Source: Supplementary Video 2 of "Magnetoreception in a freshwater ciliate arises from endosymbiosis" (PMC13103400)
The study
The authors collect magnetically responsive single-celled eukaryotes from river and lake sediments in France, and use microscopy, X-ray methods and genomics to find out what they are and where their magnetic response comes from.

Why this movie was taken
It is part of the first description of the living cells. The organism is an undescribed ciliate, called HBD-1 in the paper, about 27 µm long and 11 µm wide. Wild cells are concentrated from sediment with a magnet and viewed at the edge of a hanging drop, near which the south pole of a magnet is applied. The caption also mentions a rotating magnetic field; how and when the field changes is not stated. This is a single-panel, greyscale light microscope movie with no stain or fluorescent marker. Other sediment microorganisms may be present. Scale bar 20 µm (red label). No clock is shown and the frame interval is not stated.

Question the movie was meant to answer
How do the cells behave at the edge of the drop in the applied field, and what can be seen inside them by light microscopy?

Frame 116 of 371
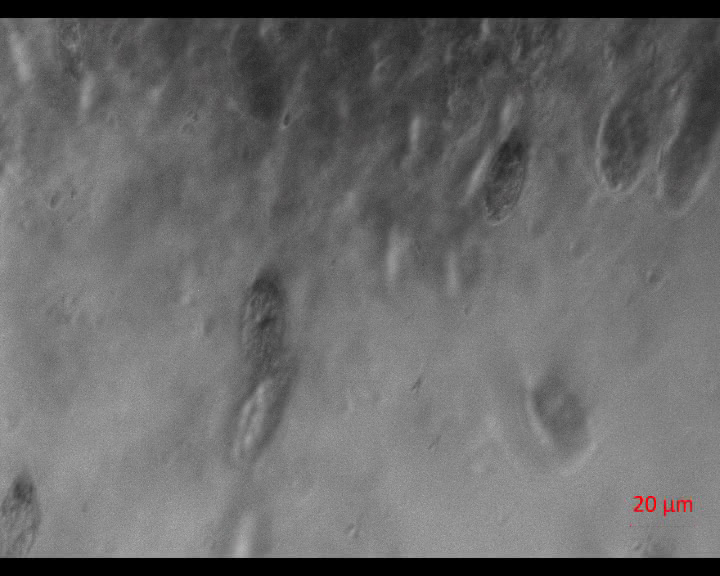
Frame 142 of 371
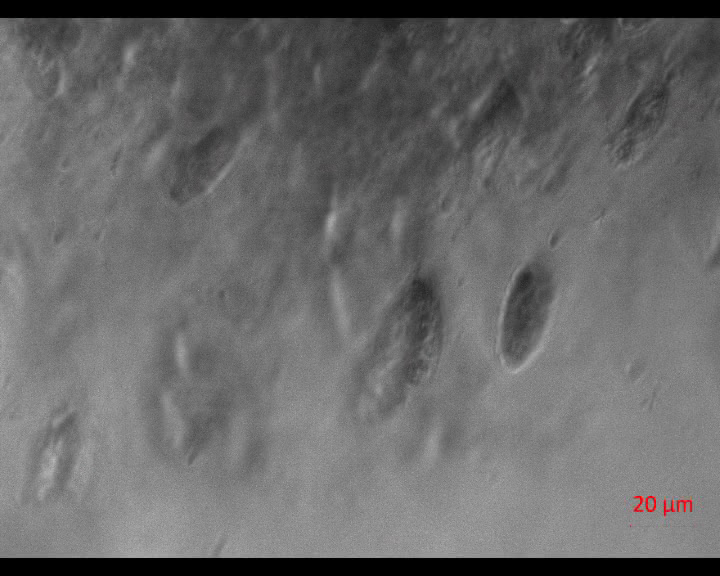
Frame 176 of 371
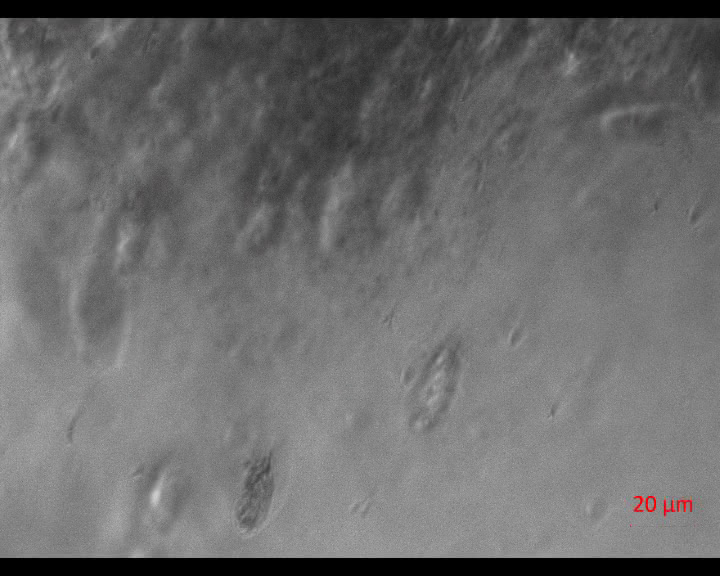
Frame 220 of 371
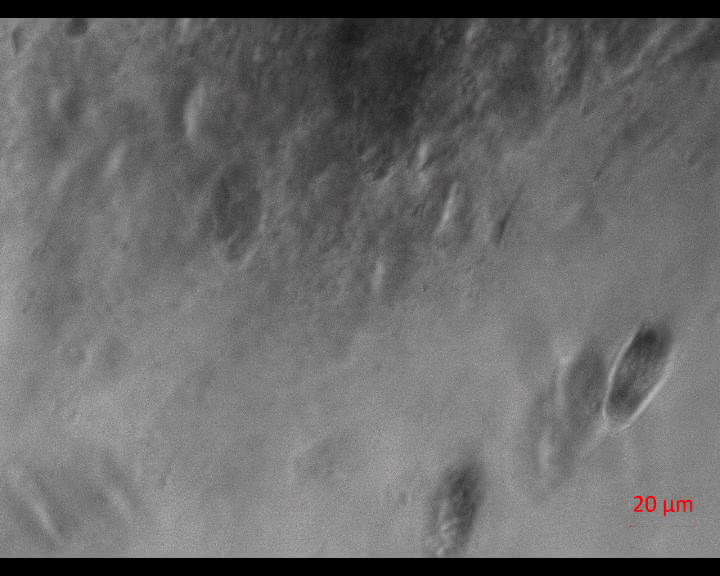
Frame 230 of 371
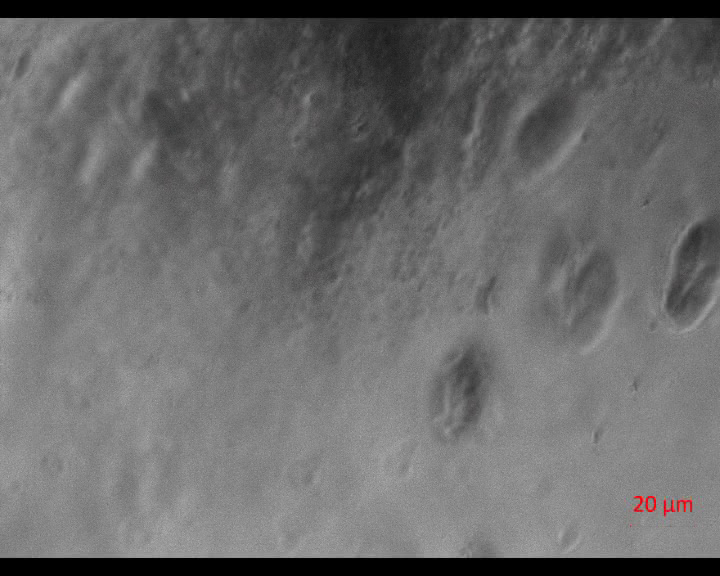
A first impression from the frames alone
Two-way shuttling on a held axis: retreat, stall and return without a U-turn. Seen: cells back away with the same end facing the crowd, slow down, then return on nearly the same axis (around frames 127-149, 170-191, 180-220, 212-244, 297-307). Small bodies nearby do not follow them. Known: many ciliates reverse their ciliary beat through calcium entry, usually followed by a reorienting turn, and some magnetotactic bacteria reverse along field lines. Inference: the field may remove the turning step of the avoiding reaction, leaving a one-dimensional back-and-forth search suited to finding a preferred depth or oxygen level. The background's picture of attraction to a pole does not predict sustained backward runs of up to about 100 µm.

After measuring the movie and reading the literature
Magnetic ciliates shuttle at the drop edge
In five of five magnetic ciliates followed through a retreat and return at the drop edge, the cell backed out of the crowd and came back without turning round, a behaviour the source paper already reports as 'ping-pong motion'.

The cause of this behaviour cannot be tested here: there is no field-off or oxygen control, and the cilia cannot be seen. What can be tested is the motion. Five ciliates were followed through a retreat from the crowded drop edge, a stop in open water and a return, over about 70-120 µm. Re-tracking in both directions reproduced all five within 10 px. In none did the cell turn round: its image matched itself better than its half-turn in 189 of 190 comparisons, and in three cells the dark end faced the crowd in every frame of both legs. The outward leg is therefore backward swimming. The five were picked because they seemed to reverse, so they give no frequency; an automatic sample kept 12 moving tracks, 2 with a reversal and none with a U-turn.

Flow does not explain it. Small bodies nearby have median vertical velocities near zero, though some are swimming bacteria, and ciliates often pass in opposite directions. Nor does a rotating field: turns are not synchronous and the texture axis is steady.

Some results went against the first reader. Two listed examples, 127-149 and 180-220, probably join two different cells on the right. The axis is loose: three of five cells return on lines 23-41 degrees from the outward one. The stall lasts 3-6 frames. I also withdraw two later turns of one cell, because its appearance and dark end change.

In Video 1, 14 of 22 tracks at the edge reversed, against 6 of 58 after the magnet flip, but crowding and position changed too. In Video 4, 40 of 65 tracks reversed along the body axis, an upper bound, and 10 of 65 had a large axis change that may be a U-turn or a tracking error.

The source paper already reports back-and-forth swimming at the drop edge in an unchanged field and calls it 'ping-pong motion'. Its Fig. 1 and supplementary figure legends show no trajectories. The nearest outside paper shows the same shuttling in multicellular magnetotactic prokaryotes, lost when oil replaces air. Oxygen is thus a likely trigger by analogy; contact is the main rival, and Paramecium trapped in a capillary shuttles similarly.

What remains is a hypothesis, that magnetic torque limits the turn of the avoiding reaction. The missing U-turns fit it, the axis swings count against full removal, and this movie cannot decide.

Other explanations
1. Mechanical avoiding reaction to the edge or neighbours. For: dense crowd; contact makes ciliates back up; Paramecium in a dead-ended capillary shuttles without turning. Against: nothing decisive here; the outer turn in open water fits it too. About 35%, may act with oxygen.
2. Field removes the turning step (first reader). For: no U-turn in 5 of 5 events. Against: D, E and F returned on lines 23-41 degrees from the outward one; no field-off control, so it is unknown whether this ciliate would turn. About 25% in the weak form that torque limits the turn; full removal about 5%.
3. Advection. Against: small bodies, opposite simultaneous directions. Under 3%.
4. Identity swaps. Likely in two listed intervals and in the later F turns; excluded by re-tracking and patch matching in the five counted events. Under 5% for the phenomenon.
5. Rotating field drives reversals (Video 2 caption). Against: turns spread over f115-f302, texture axis steady at 17-26 degrees, text says field unchanged. About 3%.

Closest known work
PMC13103400 (source, opened): same cells, same behaviour, named and not quantified in what I read. PMC11480751 (opened; nearest outside paper): multicellular magnetotactic prokaryotes in a hanging drop jump out and return in one dimension along field lines with sudden reversal, lost under oil, modelled as magneto-aerotaxis; differs in organism (bacterial consortium, not a ciliate). PMC4052044 (opened): Paramecium in a dead-ended capillary too narrow to turn in; differs in that walls constrain it, over 0.3-4 mm. PMC8208649 (opened): calcium-based avoiding reaction, graded. PMC13154873 (abstract opening only). Left as new: only the measurements in five cells and an untested idea about turning.

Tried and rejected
Flow. Synchronous field-driven reversal. Splices or duplicated frames. Identity swaps. Trackers G and H drifted, B and C did not return, E's early leg failed re-tracking, F's later turns (f321, f333) withdrawn. First Video 4 tracking run returned nothing; replaced by a check. Automatic sampling in the main movie was weak: 14 consistent tracks, 2 reversals, so it gives no frequency. Link between axis swing and the outer turn: suggested in D and E, absent in I, not separable from wobble.

